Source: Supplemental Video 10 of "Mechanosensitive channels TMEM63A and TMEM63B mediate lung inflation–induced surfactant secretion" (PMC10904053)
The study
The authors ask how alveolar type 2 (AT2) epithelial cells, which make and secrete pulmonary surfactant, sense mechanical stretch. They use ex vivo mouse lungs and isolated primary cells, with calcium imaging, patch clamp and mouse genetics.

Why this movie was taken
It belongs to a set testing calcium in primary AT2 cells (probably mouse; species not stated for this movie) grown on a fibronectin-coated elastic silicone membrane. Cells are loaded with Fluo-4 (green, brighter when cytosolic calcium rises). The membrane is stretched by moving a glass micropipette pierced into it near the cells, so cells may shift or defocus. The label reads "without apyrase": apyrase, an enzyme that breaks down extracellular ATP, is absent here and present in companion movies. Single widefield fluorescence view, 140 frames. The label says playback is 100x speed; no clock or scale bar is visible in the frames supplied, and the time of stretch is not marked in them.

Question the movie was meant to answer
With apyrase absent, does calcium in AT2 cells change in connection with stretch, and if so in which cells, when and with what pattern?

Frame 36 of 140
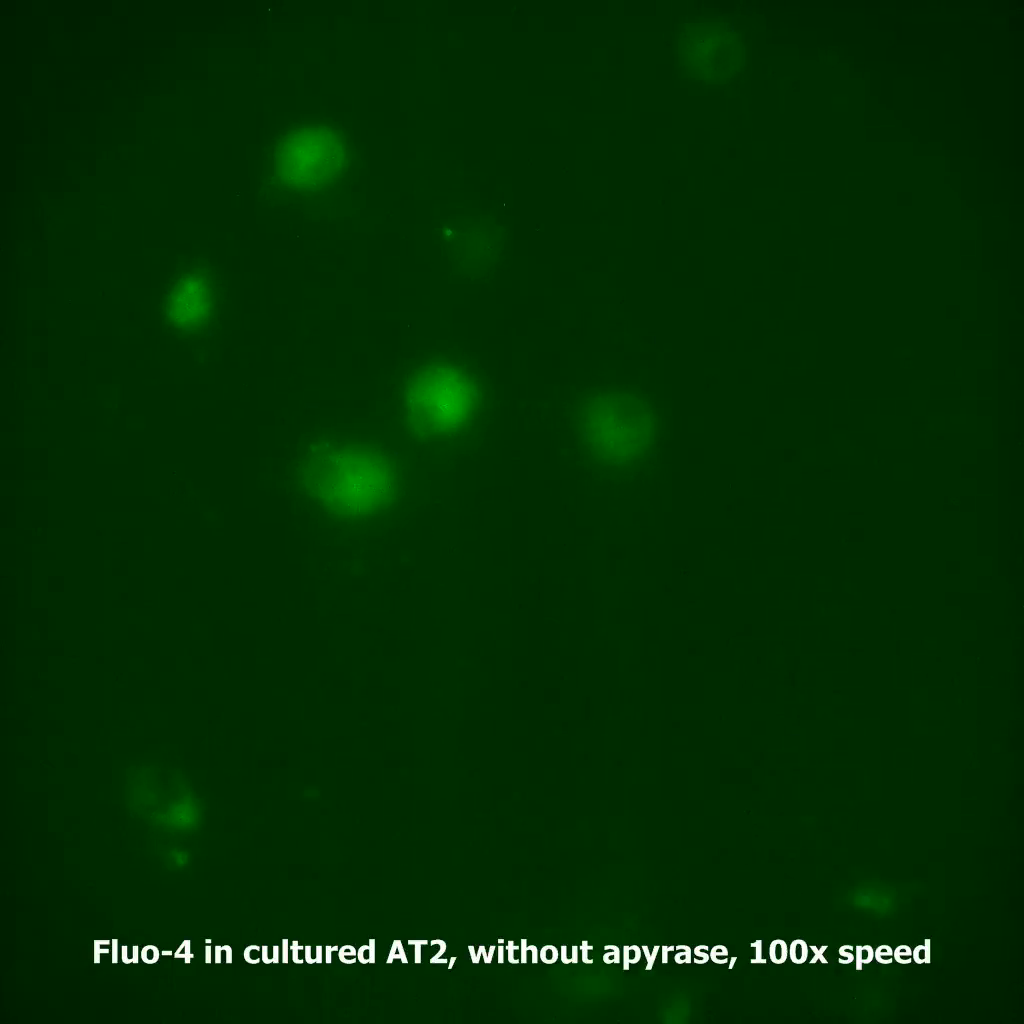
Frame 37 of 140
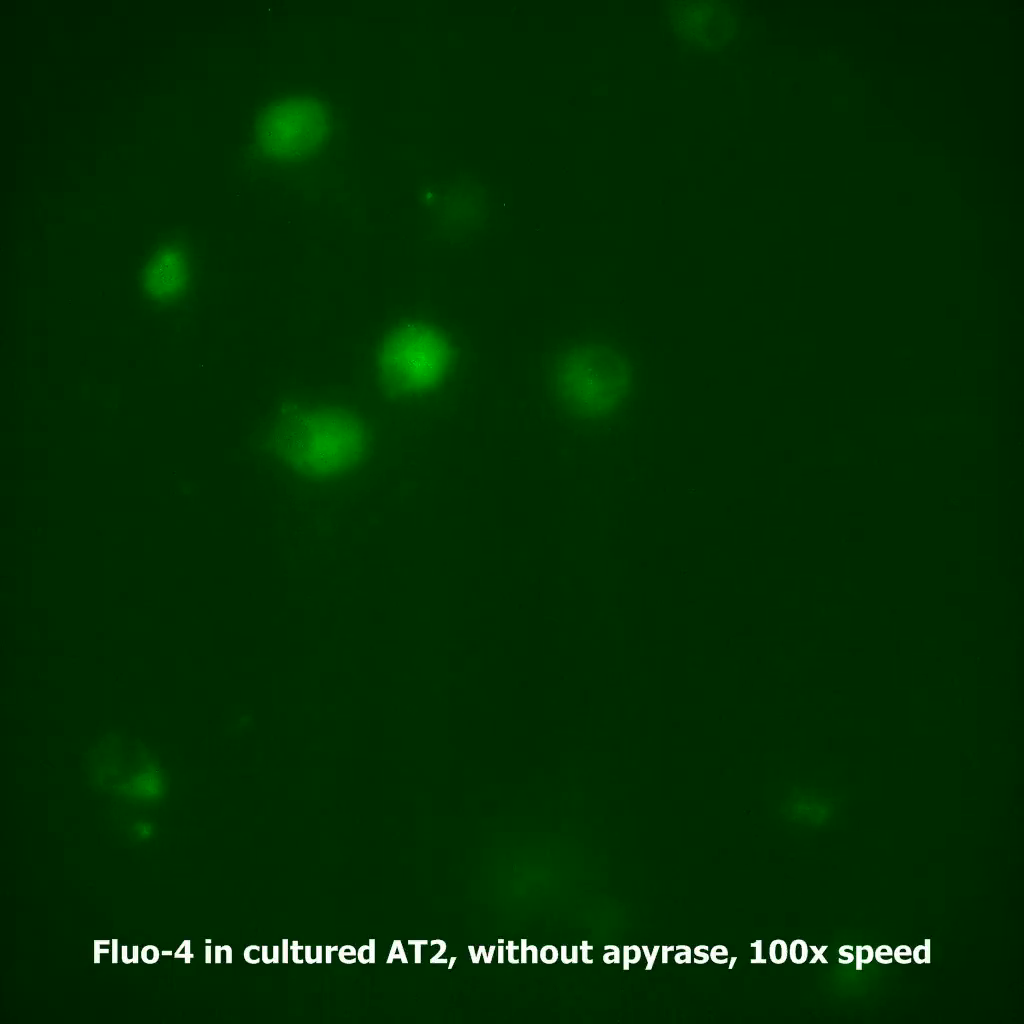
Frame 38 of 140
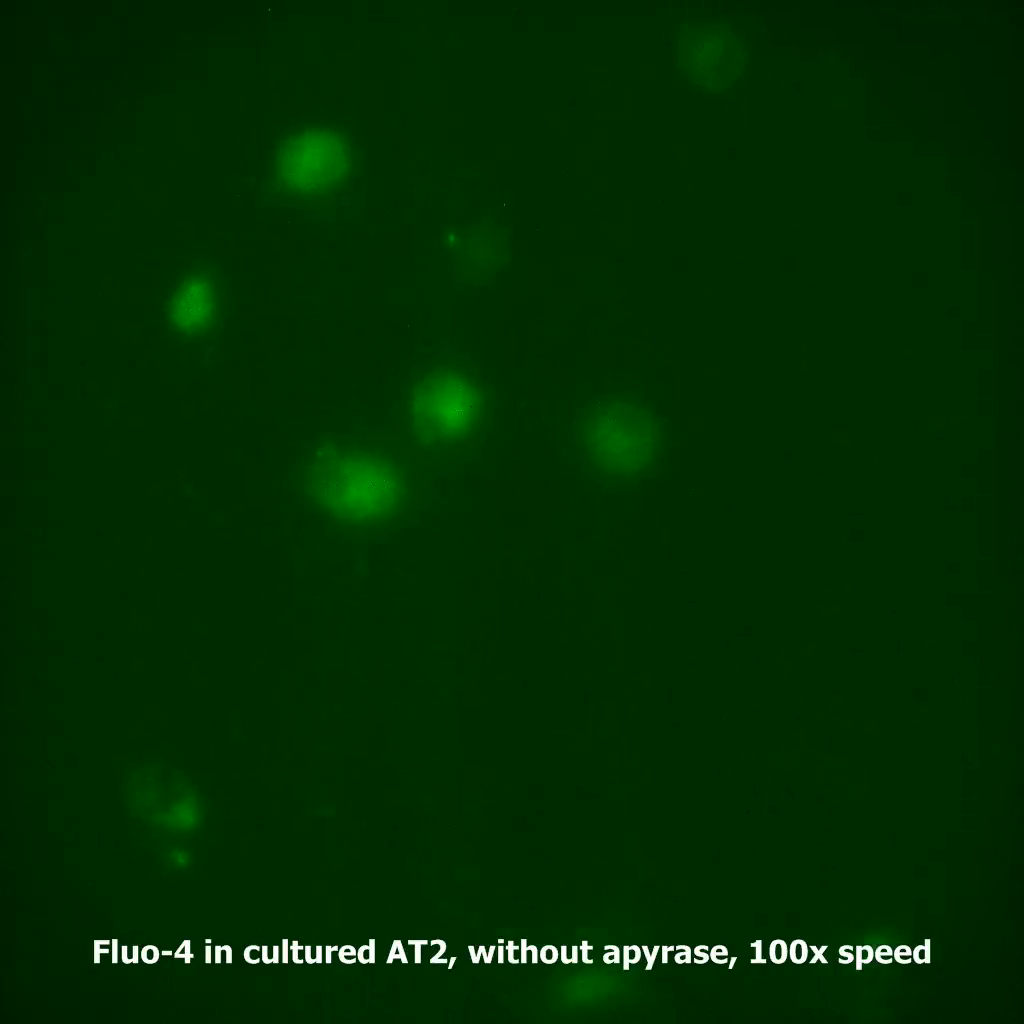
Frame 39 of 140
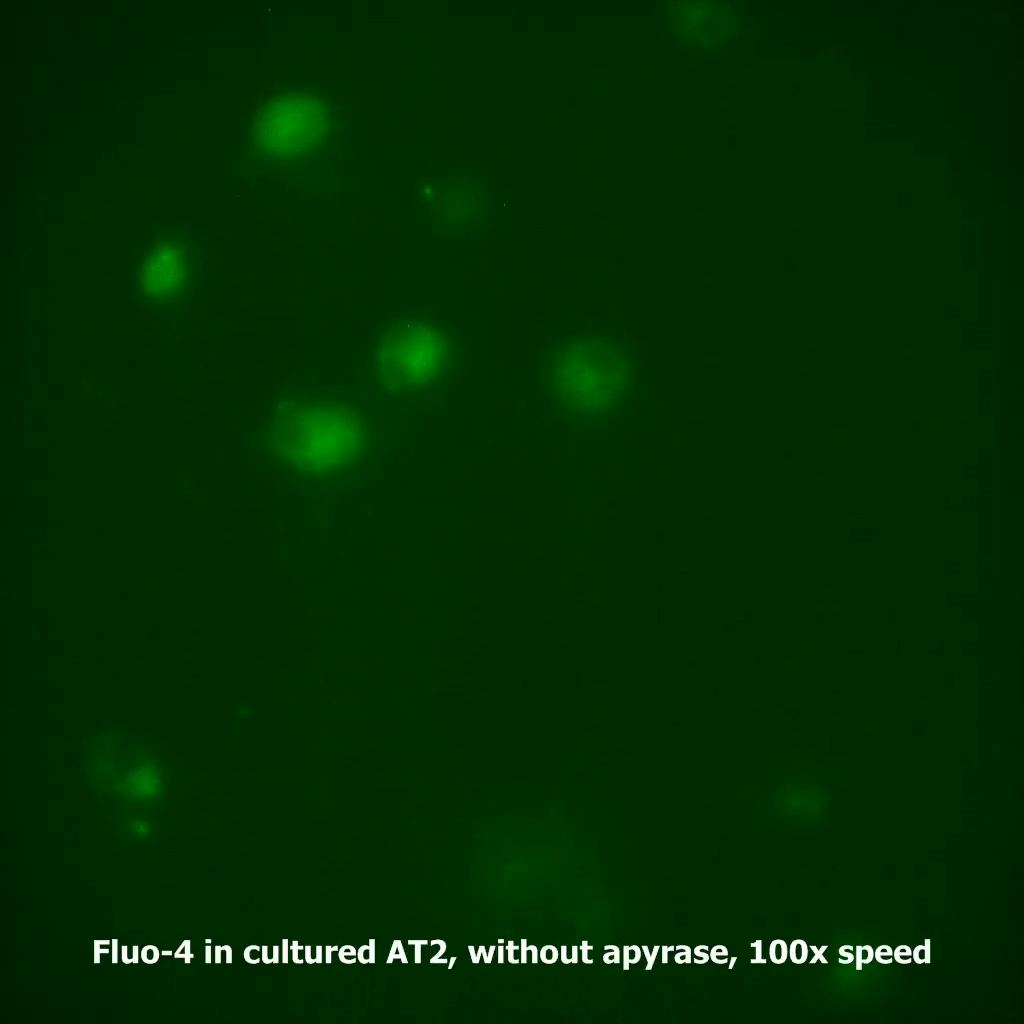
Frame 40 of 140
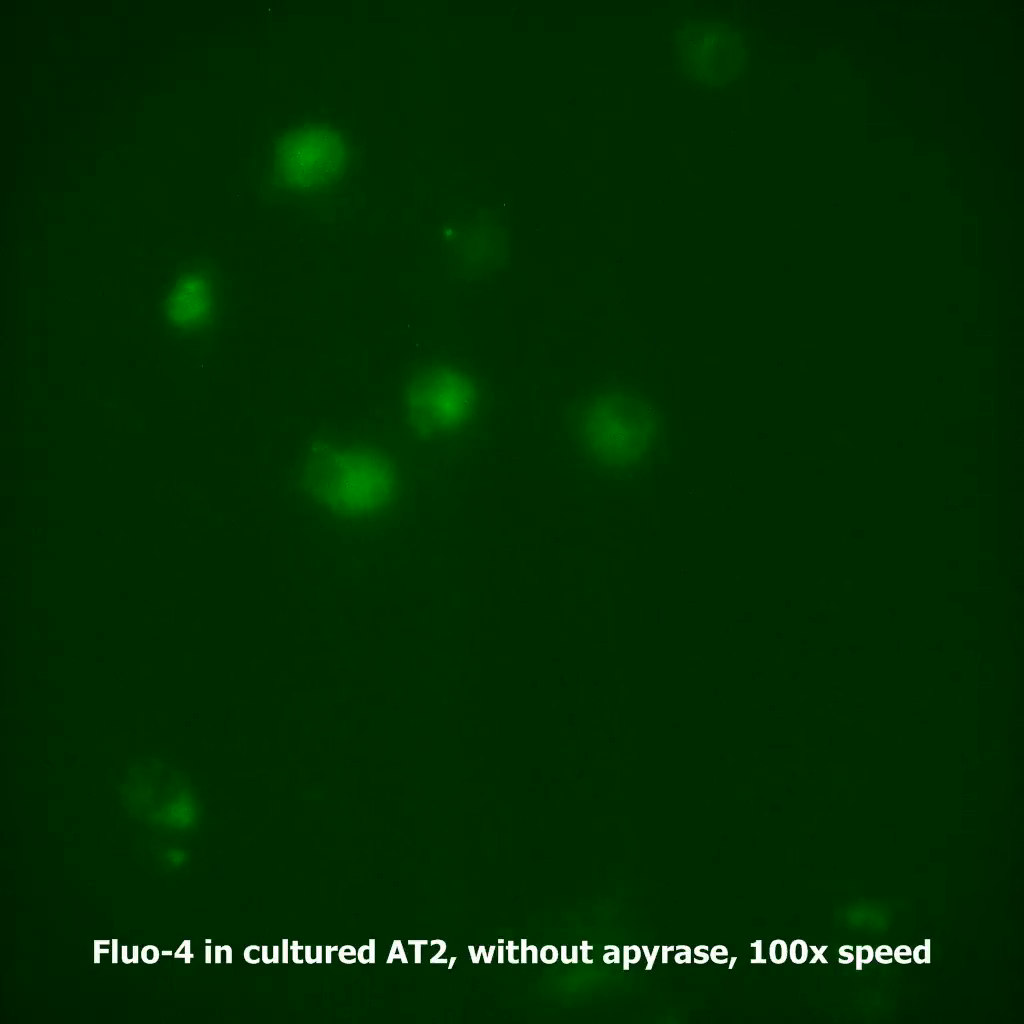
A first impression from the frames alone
A short bout of stretch is followed by calcium oscillations that outlast it by more than 80 frames. Seen: no clear pulses through frame 33. The upper cell begins to rise with the first movement at frame 35, fires again at 51, then keeps pulsing on a nearly still membrane (about 64, 75, 85, 97, 104, 125, 135). The lower and top cells also pulse after stretching stops, which is near frame 54. Most pulls get no response, so stretch does not act as a beat-by-beat trigger here. Inference: stretch may switch a cell into an oscillating state, through lingering extracellular ATP on P2Y receptors, IP3-driven store cycling, or lasting tension from residual membrane deformation. Known: IP3-receptor release with SERCA refilling can sustain oscillations without continuing stimulation by movement. Onset in three cells could still be spontaneous or caused by illumination, since the baseline is only about 33 frames.

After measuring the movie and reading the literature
Lung cells keep pulsing calcium after stretching stops
In one film, three of six measurable lung surfactant cells kept giving calcium pulses long after their support stopped being stretched, a response the paper itself already plots and attributes to released ATP.

Two tests that the causal claim needs are missing and cannot be run here: an unstretched dish filmed for the full length, and ATP removal after pulsing has begun. What follows separates what is seen from what is inferred.

Seen. Alveolar type 2 cells secrete surfactant when stretched. In this film 3 of 6 measurable cells keep pulsing calcium after the stretching ends. The field is still to frame 34, is pulled by up to about 40 by 28 pixels in frames 35-53, and returns within about one pixel. The upper cell peaks at 37 and 51 during stretch, and seven more times on the still membrane; the top cell gives nine and the lower cell seven smaller pulses. Two cells never pulse after stretch and one shows a single marginal blip. Single whole cells brighten in turn on a flat background, so focus or light flicker is excluded.

Two details do not hold. The baseline is not silent: the right cell flashes at frames 2 and 5, and the lower cell rises at 34, just before visible movement. And whether most pulls fail cannot be judged, because position jumps between extremes from frame to frame and pulls are probably undersampled.

Inferred. The likeliest cause is ATP released by stretch acting through P2Y receptors and calcium stores. The two apyrase films show no pulses in 8 regions, by a test that recovers at least 150 of 160 injected pulses of the smaller size seen here. However, both films show one and the same field, and last about two minutes. In lung, apyrase abolishes post-inflation transients, and ATP alone keeps cells spiking for nine minutes without inflation. Lingering ATP is therefore enough to explain persistence. Spontaneous or light-driven onset is not excluded: the chance of no pulse in the first 33 frames is 5-9% per cell. Lasting tension is unlikely but some bottom-left displacement remains. An apparent wave from lower to upper cell failed a shift test (p = 0.14).

Already reported. The text cites this video for stretch-elicited oscillations. Figure 2F plots 26 cells, flat before stretch and spiking, some repeatedly, for up to seven minutes afterwards, and Supplemental Figure 2A shows the same persistence after inflation in lung. PMC9529882 reports AT2 oscillations after one 15-second hyperinflation in mouse lung. What is left is interval measurements in three cells and an untested question, whether pulsing becomes independent of ATP. Interest is low.

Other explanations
1. Spontaneous or light-induced oscillation that happens to begin near stretch, about 15%. For: pre-stretch flashes in 2 of 6 cells (right at 2 and 5, lower at 34); no unstretched control; if pulses fell uniformly over the film, the chance of none in the first 33 frames is 0.089, 0.052 and 0.089 for the upper, top and lower cells, none below 0.05, and cells sharing a medium are not independent. Against: the upper cell rises within 1-3 frames of first movement; Fig. 2F shows 26 flat pre-stretch traces.

2. Lasting tension from residual deformation, about 5%. For: the bottom-left region ends displaced by about 6 x 9 px, and the upper-to-lower cell centroid distance ends about 4.5% above baseline. The latter was already drifting before stretch and shifts with fluorescence, so it is a poor strain gauge. Against: the top-to-right cell distance, up to 1.057 when pulled, returns to 1.00; the upper field returns within 1 px; constant stretch with apyrase is quiet in the one field.

3. Membrane damage or pipette piercing as the ATP source, about 5% as a separate trigger. For: the pipette is pierced in near the cells (Methods) and one rise precedes visible motion. Against: cells keep dye and recover repeatedly. Not tested.

4. Focus, motion or display artefact, under 1% for post-stretch pulses (fixed ROI, one cell at a time, steady background).

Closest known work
PMC10904053 (source, opened): same experiment and result; intervals and initiation-versus-maintenance not separated.

PMC9529882 (opened by passage) is the nearest outside paper: one 15-s lung hyperinflation induces transient cytosolic calcium oscillations in AT2 cells of mouse lung, imaged at 5 cmH2O; xestospongin C blocks the calcium increases. Same: brief stretch then oscillations. Differs: intact alveoli with AT1 cells present, rather than AT2 cells on a membrane. It cites Ashino 2000 on AT2 oscillations and exocytosis, which I did not open.

PMC3792447 (opened by passage): review of stretch-induced ATP release and P2X4/P2Y2 in surfactant secretion; no oscillation record in the passages read.

PMC5979391 (opened by word search, no match for oscillation): abstract says ATP from stretched AT1 cells signals AT2 exocytosis.

PMC3210789 (abstract only): deformation, ATP and P2Y2 repair in rat AT1 cells.

Left as new: only interval measurements in 3 cells and the pre-stretch flashes in 2; neither changes the paper's conclusion.

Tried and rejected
Cell-to-cell wave: lower-cell peaks often precede upper-cell peaks by 1-5 frames (60/64, 83/85, 95/97, 123/125, 131/136), but cross-correlation (maximum 0.35 at lag 3) fails circular-shift tests: p = 0.14; top to upper p = 0.33, top to lower p = 0.91. Rejected as unproven.
Two independent apyrase controls: rejected, same field.
Pulses in two dim cells: peaks appear but base signal is near zero, so relative values are meaningless; not counted.
Artefact checks: tracked and fixed ROI agree; difference images cell-specific; background flat; no saturation.
Residual strain: not found between top and right cells; present in the bottom-left region.
Frame interval in seconds: not recoverable from the PNG frames, so times are in frames.
s011 is a gross lung movie of no use here.

